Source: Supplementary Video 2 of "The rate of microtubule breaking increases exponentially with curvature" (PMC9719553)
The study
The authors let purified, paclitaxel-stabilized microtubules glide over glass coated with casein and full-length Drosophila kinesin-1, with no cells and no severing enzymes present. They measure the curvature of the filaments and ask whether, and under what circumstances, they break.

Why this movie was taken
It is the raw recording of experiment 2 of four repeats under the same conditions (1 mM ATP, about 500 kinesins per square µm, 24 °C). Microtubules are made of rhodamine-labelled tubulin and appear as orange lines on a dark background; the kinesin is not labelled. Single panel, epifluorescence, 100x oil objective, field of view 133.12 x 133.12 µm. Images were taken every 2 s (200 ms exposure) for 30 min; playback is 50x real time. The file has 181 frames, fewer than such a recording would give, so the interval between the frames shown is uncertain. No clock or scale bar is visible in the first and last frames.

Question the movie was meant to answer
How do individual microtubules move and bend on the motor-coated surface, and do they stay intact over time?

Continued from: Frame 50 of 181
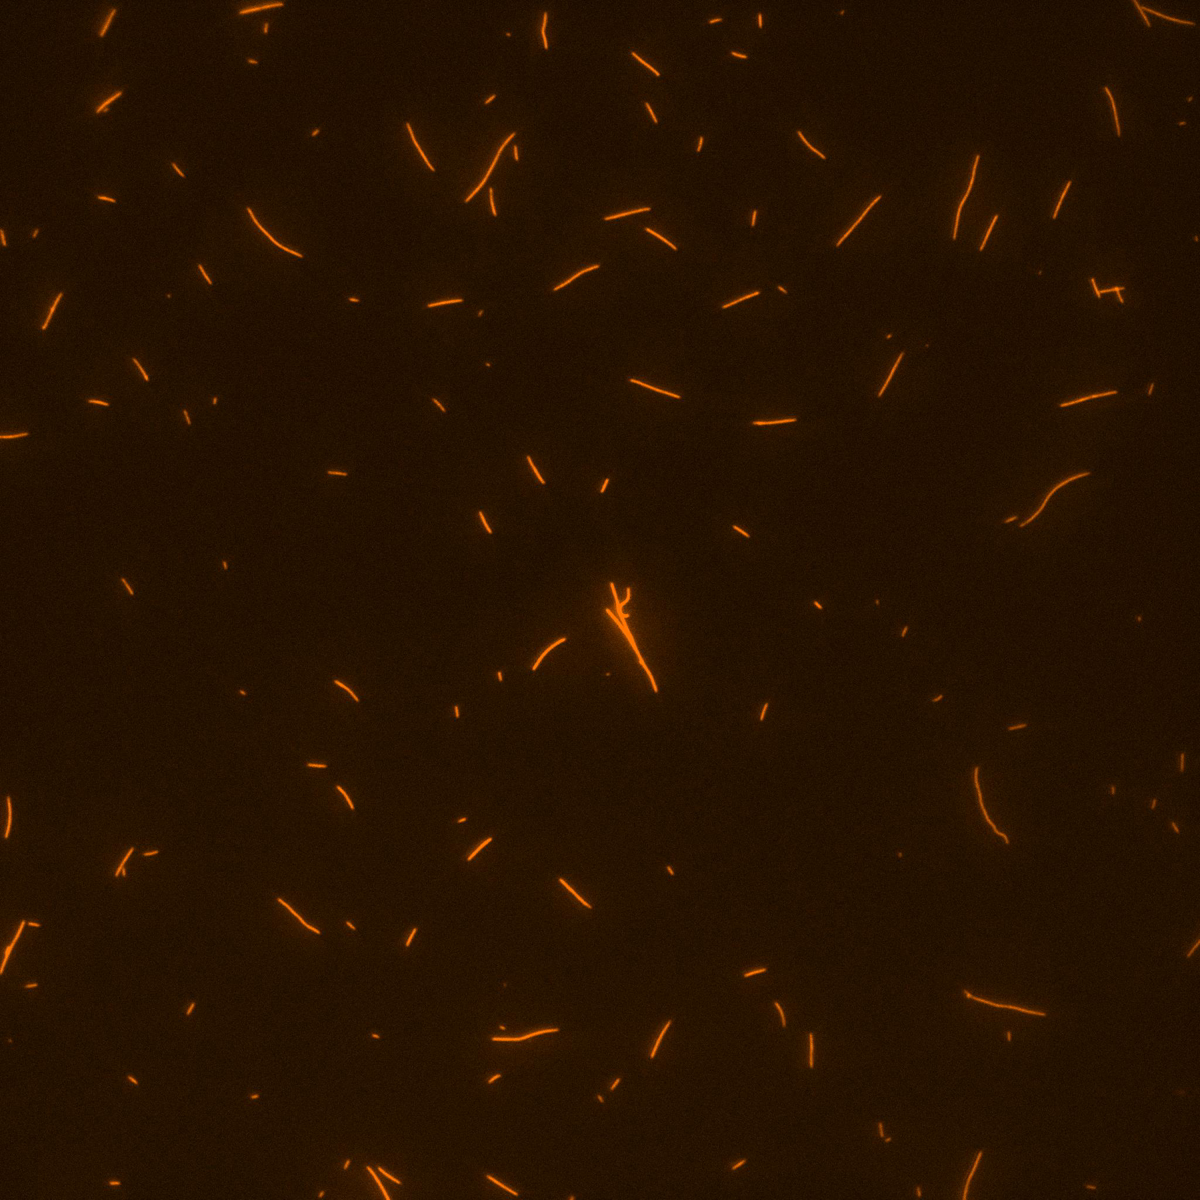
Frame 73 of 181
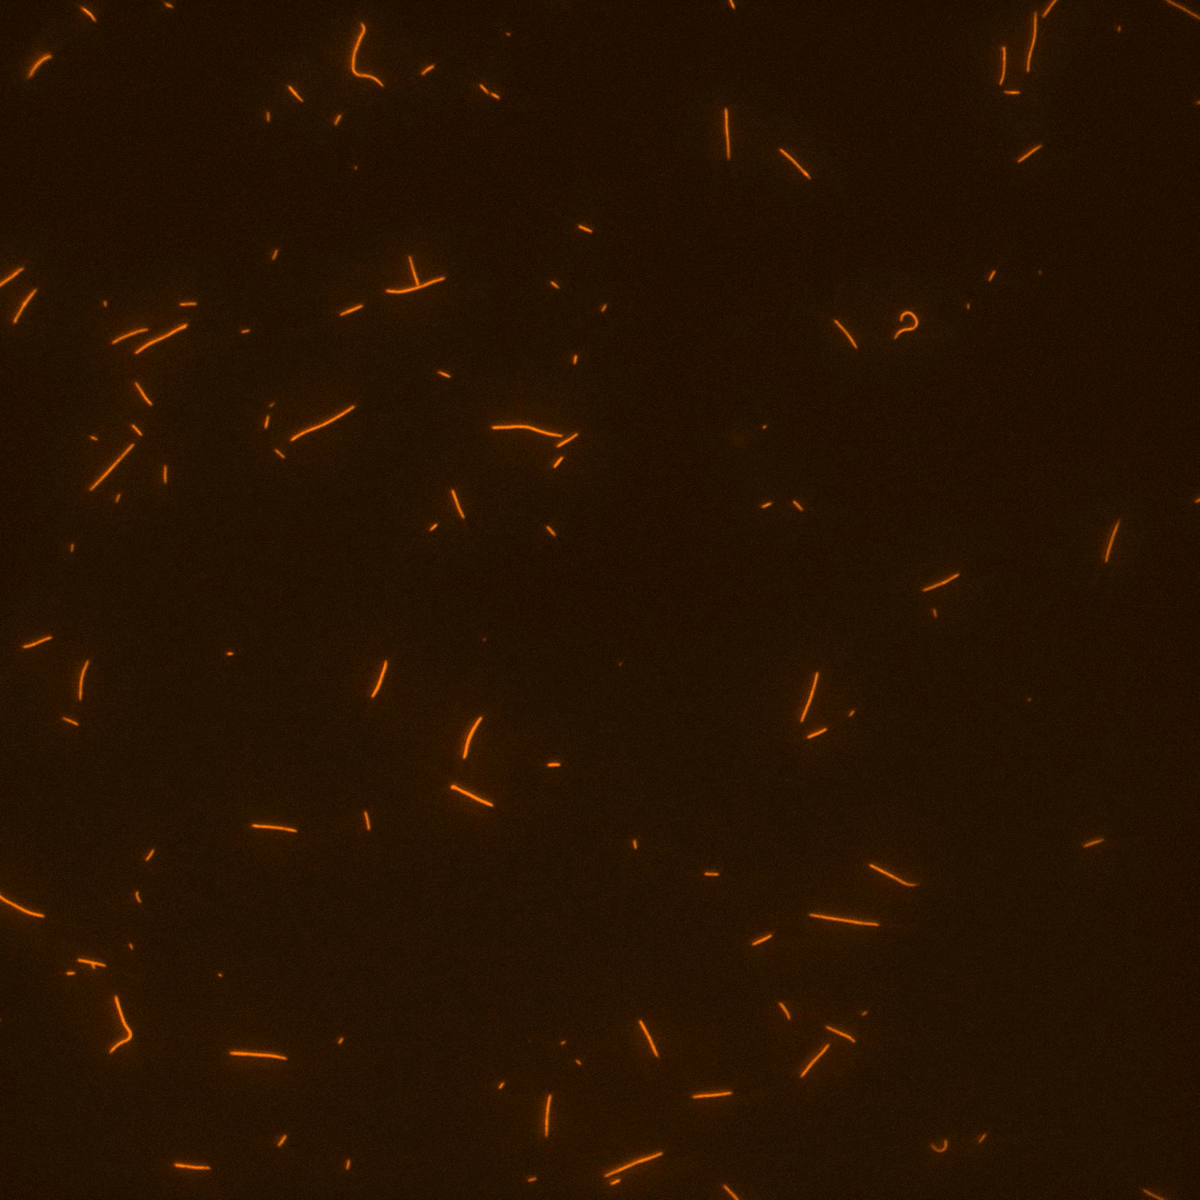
Kinesins are still gliding and bending the microtubules, and crowding has proved temporary: the central branched cluster was gone within four frames, though its members cannot be traced individually. A later T-shaped cluster also dispersed.

Motor-driven bending continues at scattered sites. In the upper right, a microtubule of about 6 µm is curled into a question-mark loop of about 1 µm radius. Two others, upper left and lower left, have sharp elbows between straighter arms, probably where the tip turned and the body is following. Each looks continuous, although a kink hiding a weakened lattice cannot be excluded. The loop lies about 20 µm from the earlier zigzag, so one fixed defect does not explain both.

Long filaments are thinning out. Averaged over this interval, about 7 per frame reach 9 µm, against about 13 in the first 17 frames, and the mean length has slipped from 3.6 to about 3.2 µm while the number of filaments and specks is slightly up. Filaments of roughly 12–13 µm still pass through, so single frames fluctuate, but the averaged decline fits gradual breakage. Loss of long filaments from the surface could do the same. No individual break can be established.

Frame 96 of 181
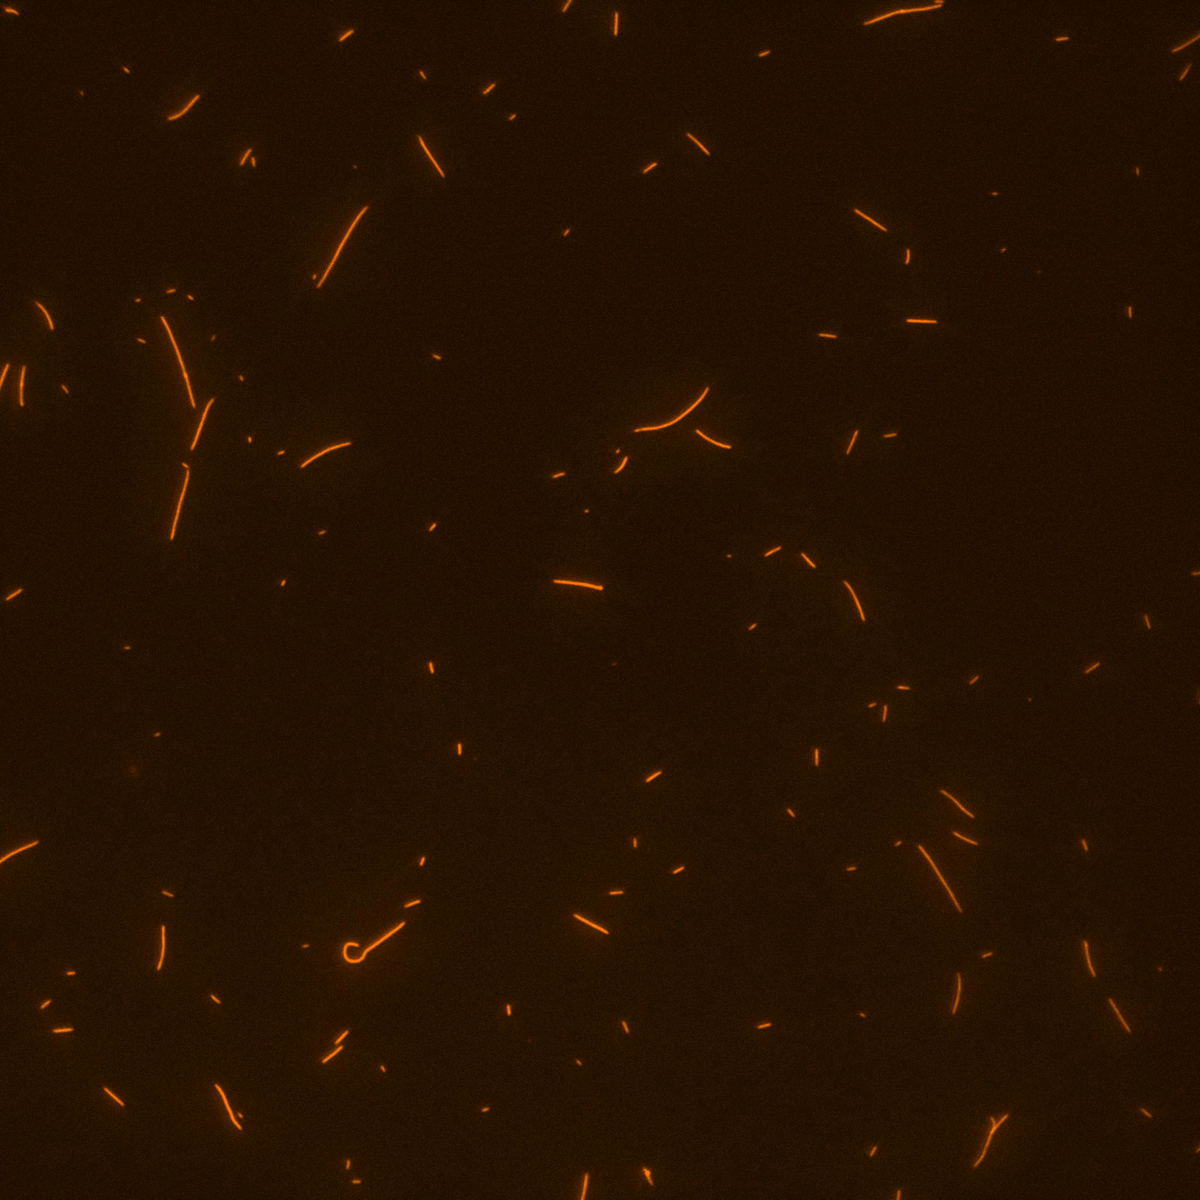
Kinesins continue to glide and coil microtubules while the population keeps shifting toward shorter lengths. The clearest bend, in the lower left, is a filament whose end is wound into a nearly closed loop of about 1 µm radius, with a straight arm of 5–6 µm. It measured 11 µm when straight two frames ago, and its contour still looks continuous, so motors have wrapped it along its own curved track without cutting it so far.

The question-mark loop stayed within about 7 µm of its site for six frames, hooking and coiling repeatedly, where free gliding would cover over 50 µm. Then it straightened and glided off at about 6 µm, its original length, so repeated bending near 1 µm radius did not sever it.

This interval averages only about 4 filaments of at least 9 µm per frame, against 6 to 7 in the one before, with a mean length near 2.8 µm and more pieces under 2 µm. Chance turnover is a poor explanation for so steady a decline; breakage, wear from the ends or loss of long filaments would fit. Stuck specks are also becoming more common, and a stuck short filament near the centre keeps its place and length.

Left of centre, three filaments line up end to end. The top one glides the opposite way to the other two, so the row is a chance alignment, not one broken microtubule.

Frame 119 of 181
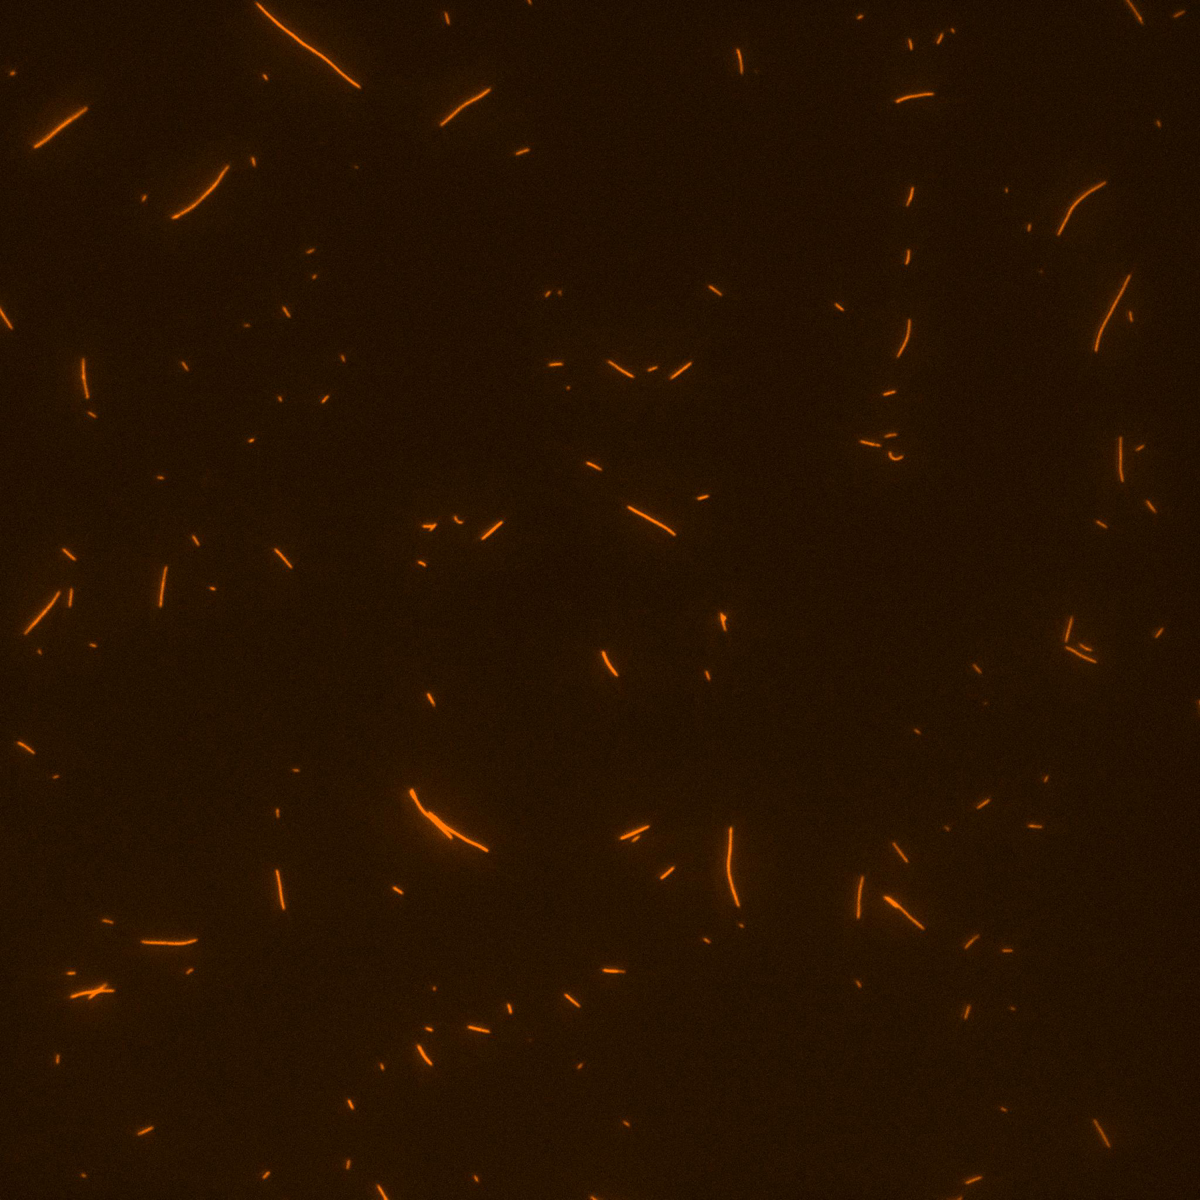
The kinesins have probably torn a piece from the coiled lower-left microtubule. One frame after the last note its summed fluorescence fell by about a tenth, and a new piece of about 1.1 µm, carrying just that much fluorescence, lay about 8.5 µm from the loop, one frame's gliding away. No other mobile filament of matching brightness was near enough to be its source, though landing from solution cannot be excluded. The parent coiled again, then left straight at about 9.2 µm, against 11 µm before, and a submicrometre speck stayed stuck where its coiled inner end had been. Motors pushing against a held tip probably broke the lattice in or near its tightest bend.

The population fits such losses. Averaged over this interval, pieces under 2 µm number about 85 per frame, against 55–60 at the start, while filaments of at least 9 µm have fallen from 13 to 4. About 35 pieces are now stuck, roughly twice as many as early on, so part of the rise is short pieces accumulating on the surface. A newcomer of at least 14 µm in the upper left shows that long filaments are not gone.

Crowding still brings filaments together only briefly. The thick, roughly 11 µm structure left of centre is probably two 7–8 µm filaments sharing a bright stretch, not one splitting lattice. Some very short microtubules, about 2 µm, are hooked with sub-micrometre radii. Motors need more force to buckle a shorter filament, so these may be curved or damaged lattices.

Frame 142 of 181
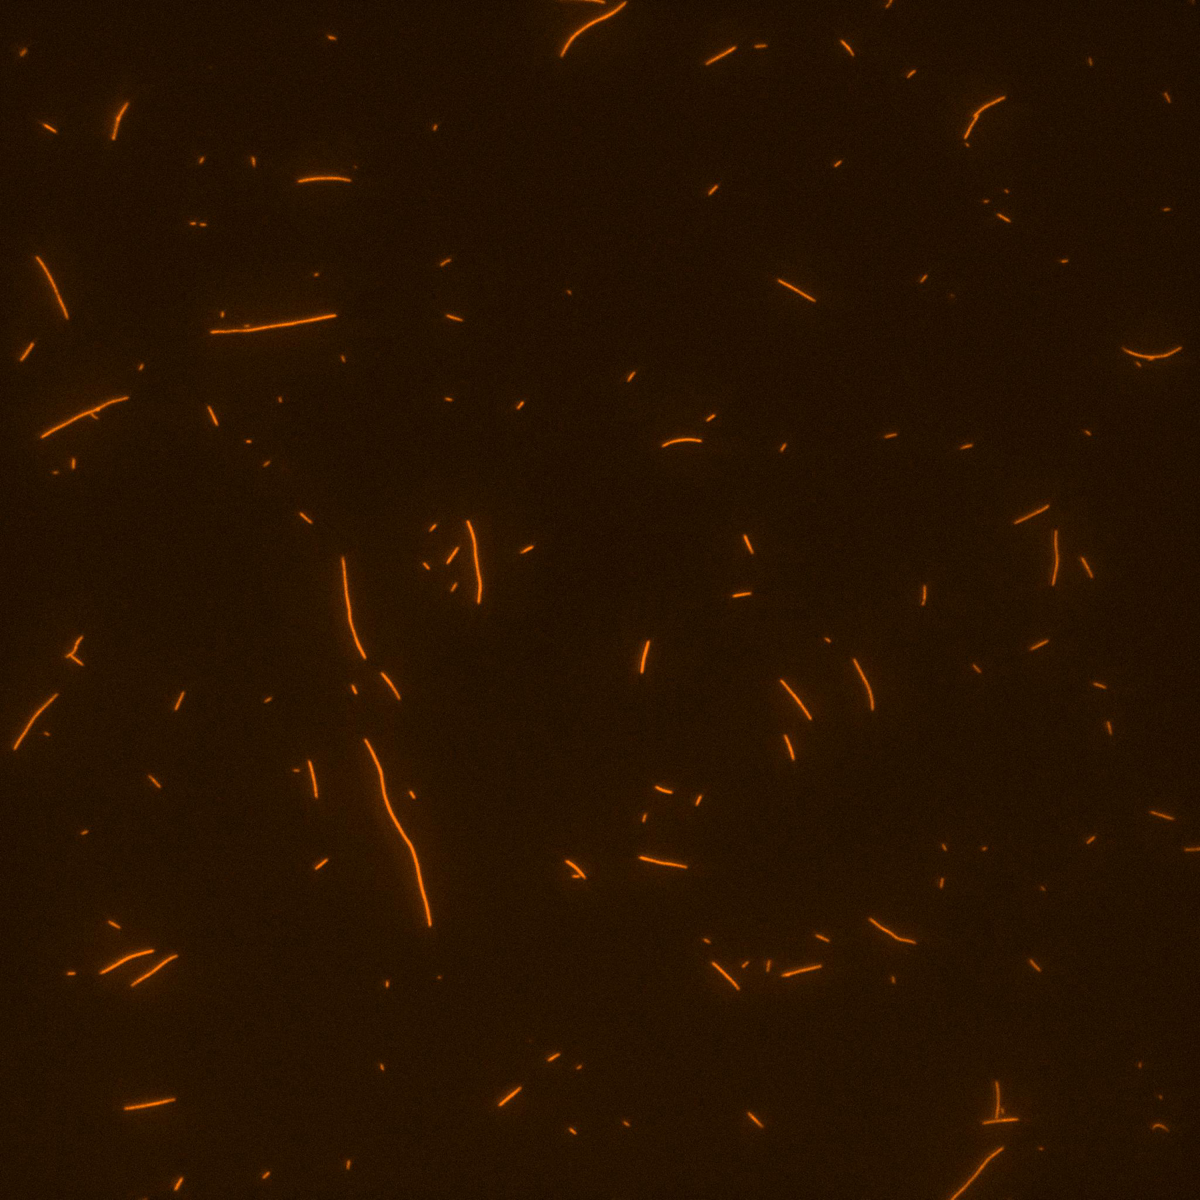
The kinesins carry the longest microtubule yet through the left half of the field, and it stays whole. It measures about 22 µm, entered from the top edge and swept down past the centre. Traced over the last eight frames, it keeps that length while its leading end advances about 70 µm, near 9 µm per frame. It met crossing filaments twice on the way and emerged continuous, with only shallow S-bends. Probably its tip wandered between motors and the body retraced that path.

Its length could reflect less shearing, or end-to-end annealing, known for paclitaxel-stabilized microtubules (PMC4999061); neither is visible here. With a 12 µm and a 14 µm filament nearby, it makes this a locally long-filament moment, but it does not undo the population trend: filaments of at least 9 µm average about 5 per frame over this interval, still well under half the starting number, and pieces under 2 µm remain numerous.

In the upper left, a 14 µm microtubule now passes over a long-stationary speck with only a slight bend, so stuck fragments do not always act as obstacles. Tiny rings of about 1 µm radius appeared briefly elsewhere; their fates are untraceable.

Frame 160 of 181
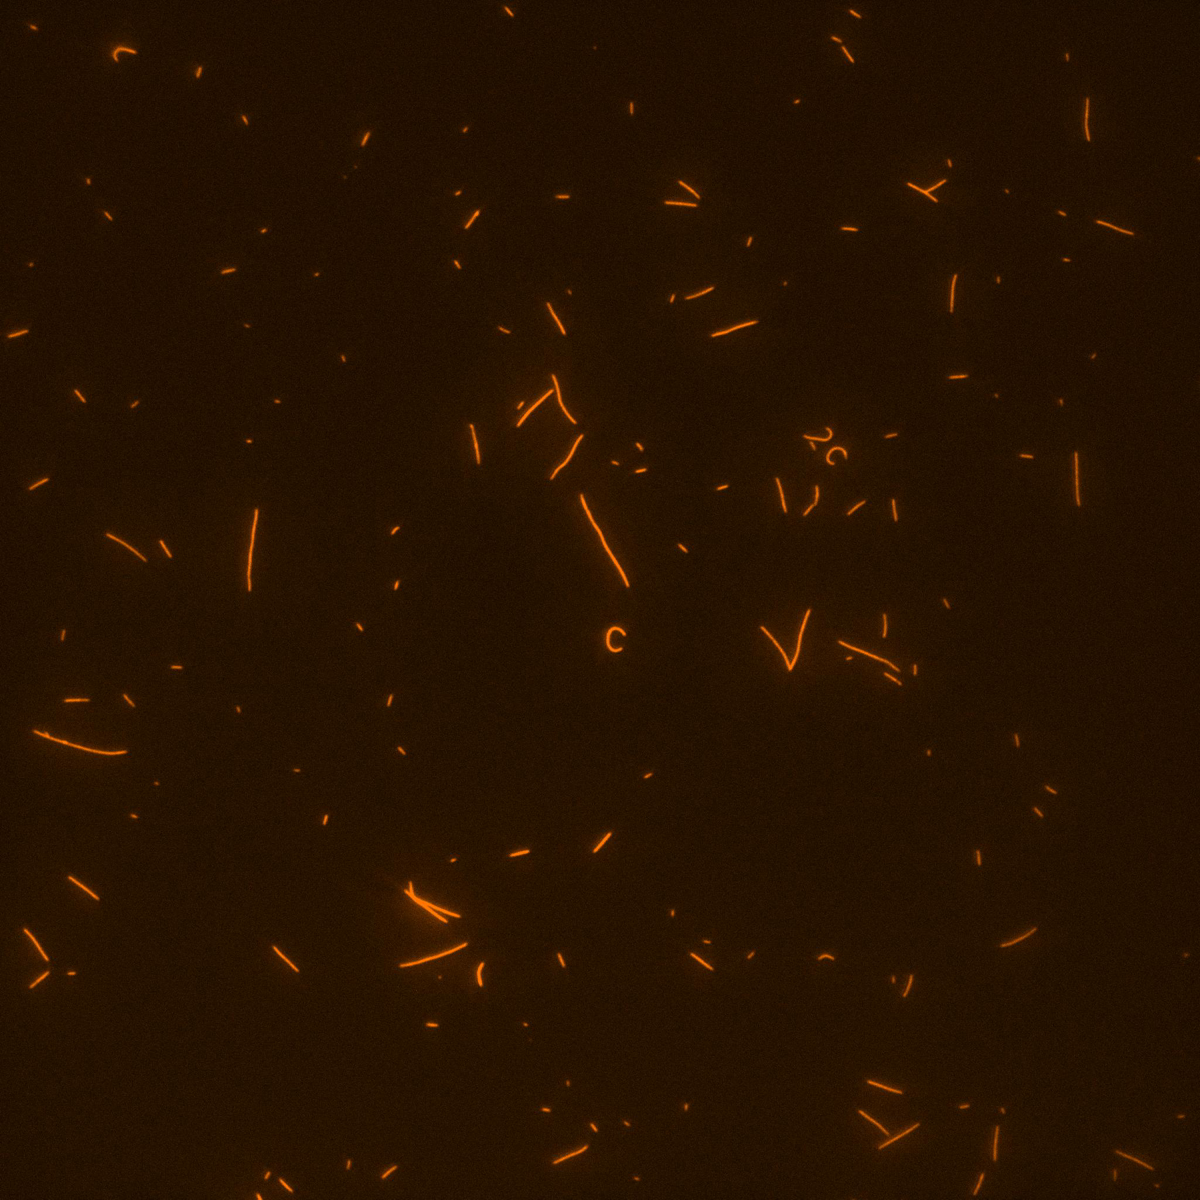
The kinesins have kept one microtubule coiled for far longer than the earlier transient buckles. Near the centre, a filament of about 5.5–6 µm arrived nearly straight at frame 149, coiled into a C with a radius a little over 1 µm, and has stayed within about 5 µm ever since, where free gliding would cover over 80 µm. Its gap points in different directions, so motors are probably driving it round its own circle rather than letting it stall. Such bending strains its outer wall by about 1%, yet its summed fluorescence stays constant, so no sizeable piece has been lost. Because it was straight before coiling, motors holding the curve is likelier than a lattice curved from the start, although bending may have reshaped it since.

A second ring nearby was probably transient: an S-shaped filament lies close to its site three frames later, as if it were unwinding.

The 22 µm microtubule was still whole three frames into this interval, then probably left across the lower edge, so the shorter longest filaments of this frame (about 11 µm) owe something to turnover. The number of filaments and specks nevertheless keeps rising, to an average near 148 per frame, while long filaments stay scarce, as expected if breakage or stuck fragments accumulate. The new V right of centre could again be two filaments meeting.

